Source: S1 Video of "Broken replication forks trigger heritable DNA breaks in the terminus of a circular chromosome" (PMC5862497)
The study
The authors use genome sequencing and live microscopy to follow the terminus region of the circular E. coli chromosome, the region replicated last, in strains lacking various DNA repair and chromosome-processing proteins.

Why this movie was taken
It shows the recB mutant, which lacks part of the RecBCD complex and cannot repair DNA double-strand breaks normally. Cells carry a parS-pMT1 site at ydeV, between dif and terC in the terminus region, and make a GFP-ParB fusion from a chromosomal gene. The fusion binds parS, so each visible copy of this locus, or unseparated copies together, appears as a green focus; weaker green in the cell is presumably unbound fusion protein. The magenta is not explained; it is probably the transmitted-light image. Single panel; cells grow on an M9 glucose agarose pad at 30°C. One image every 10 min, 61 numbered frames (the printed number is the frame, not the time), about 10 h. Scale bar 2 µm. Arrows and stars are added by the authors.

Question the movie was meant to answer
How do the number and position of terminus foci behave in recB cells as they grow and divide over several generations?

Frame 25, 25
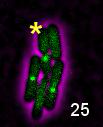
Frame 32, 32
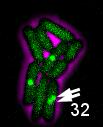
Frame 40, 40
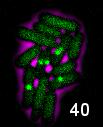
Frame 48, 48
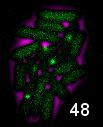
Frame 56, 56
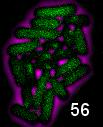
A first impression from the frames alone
A branch with earlier terminus loss escapes and then transmits ydeV equally for several generations. Seen: this cell's parent division leaves a focus in only one half (25-28). The keeper then gives a focus to each daughter (35), and later pairs separate through about 48-53, with several foci still present at 61. Cousin lines lose a focus at about the same rounds of division. Inference: a heritable lesion was repaired or left behind, or the losses are independent events. The switch from losing to stable within one pedigree is the most informative moment for separating these models. Crowding makes assignments after about 50 uncertain.

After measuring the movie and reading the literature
One bacterial line stops losing its chromosome terminus
In this repair-deficient E. coli colony, one cell makes a single daughter lacking the chromosome terminus and then gives the locus to both daughters in the next two rounds of division, an exception the authors themselves point out in the movie legend.

What could not be tested comes first. The movie shows a locus, not DNA ends, so repair, tail loss and independent losses cannot be separated. There is one such branch in one colony, and the one other circular recB movie shows no clear repeat. After frame 53 the count of foci is unreliable.

In E. coli without RecB, a cell may pass its terminus locus to only one daughter; the daughter that keeps it usually repeats this at later divisions. The first reader picked out a branch that does not.

The core event is real. The upper-middle cell, a daughter of the left founder, has one focus at 24. At about 25 it divides into a lower cell with the focus and an upper cell in which no spot exceeds the background of focus-less cells for ten frames. The keeper divides at 35 and both daughters have a focus. Each then shows a pair at 39-42, and four foci occupy the branch at 47-50; at 47 all six pairings are separated by dark gaps. Thus 3 of 3 divisions in two rounds are equal. Outlines are too poor to show four separate cells directly.

The third round did not hold. The upper-right cell shows two foci at 53-54, but the regional count rises to six, falls to two or three (zero at a stricter threshold), and returns to six at 61; late frames also give false peaks in focus-less cells. Later loss in this branch remains possible. 'Several generations' should read 'two'.

The interpretation also narrows. There is only one loss in the branch, and its founder divided normally at 16-17. This is an initial loss that was not transmitted, not a losing state switched off. Equal division by both daughters speaks against the known one-generation pause, in which one daughter resumes loss (about 17% of events), though not against a longer pause.

The source paper already reports it: the legend names the middle cell that loses a focus at 25 and returns to normal division. Table 1 gives 17.7% initial events with 74.5% transmitted, and 19 of 27 events followed beyond three generations continued. Loss followed by an equal division also appears in S2, S4, S6 and S7, all of other genotypes or linear chromosomes.

In the authors' model a broken fork leaves a linear tail on the circular chromosome and its inheritance transmits loss. Escape would mean that the keeper kept no effective tail. Fig 3 draws such an ending in recA cells through RecBCD, the enzyme missing here, so the route in this cell is unknown. The nearest earlier paper, PMC5638614, reports the same frequencies of transmission. What is left as new is the count of two equal rounds, which is minor.

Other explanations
1. Interrupted transmission, loss resuming after one normal round (about 17% of recB events). Against: both daughters divided equally, four foci at 47-50. A longer interruption, with loss resuming after 53, is not excluded and the falling counts at 55-59 would fit it. About 15%.
2. False loss at 25 (locus out of focus in the upper sister). Against: no peak above 3.7 there in frames 25-35, no division seen, diffuse green stays high, authors' star. No z-stack, so not testable directly. About 3%.
3. Lesion repaired by RecFOR. For: in recB sbcB sbcD, where RecFOR repairs breaks, transmission is 27.3%. Against: this strain has sbcB and sbcD; not testable here. About 10%.
4. Losses independent. Population figures speak against it (74.5% transmitted against 17.7% initial), but this one branch cannot distinguish it. Losses in both daughters of the left founder (25 and 28) would occur by chance about 3% of the time (0.177 squared), picked after the fact, n = 1 pair.

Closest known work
PMC5862497 (source, opened): same cell, same event, in the legend. Left as new: only the count of two equal rounds afterwards.
PMC5638614 (opened): same genotype and marker; about 75% of events transmitted for up to five generations, about 17% interrupted for one generation. Differs: complete escape is not described in the passages I read.
PMC10051365, PMC7326373, PMC3320595 (not opened; search listings only): related recombination-mutant work, so no claim is made about their contents.

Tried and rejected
No duplicated frames. Absolute green brightness: rejected, display scaling changes along the movie. Threshold 3.5: rejected, 11 false detections. Third and fourth equal rounds from late counts: rejected, 0-6 foci depending on frame and threshold, and false peaks up to 4.6 at 59. Separate cell outlines for the four foci at 47: attempted, not resolved. 'Switch after repeated losses': rejected, one loss only. Not possible here: large pedigrees, z-stacks, a DNA-end marker, sequencing of lines.

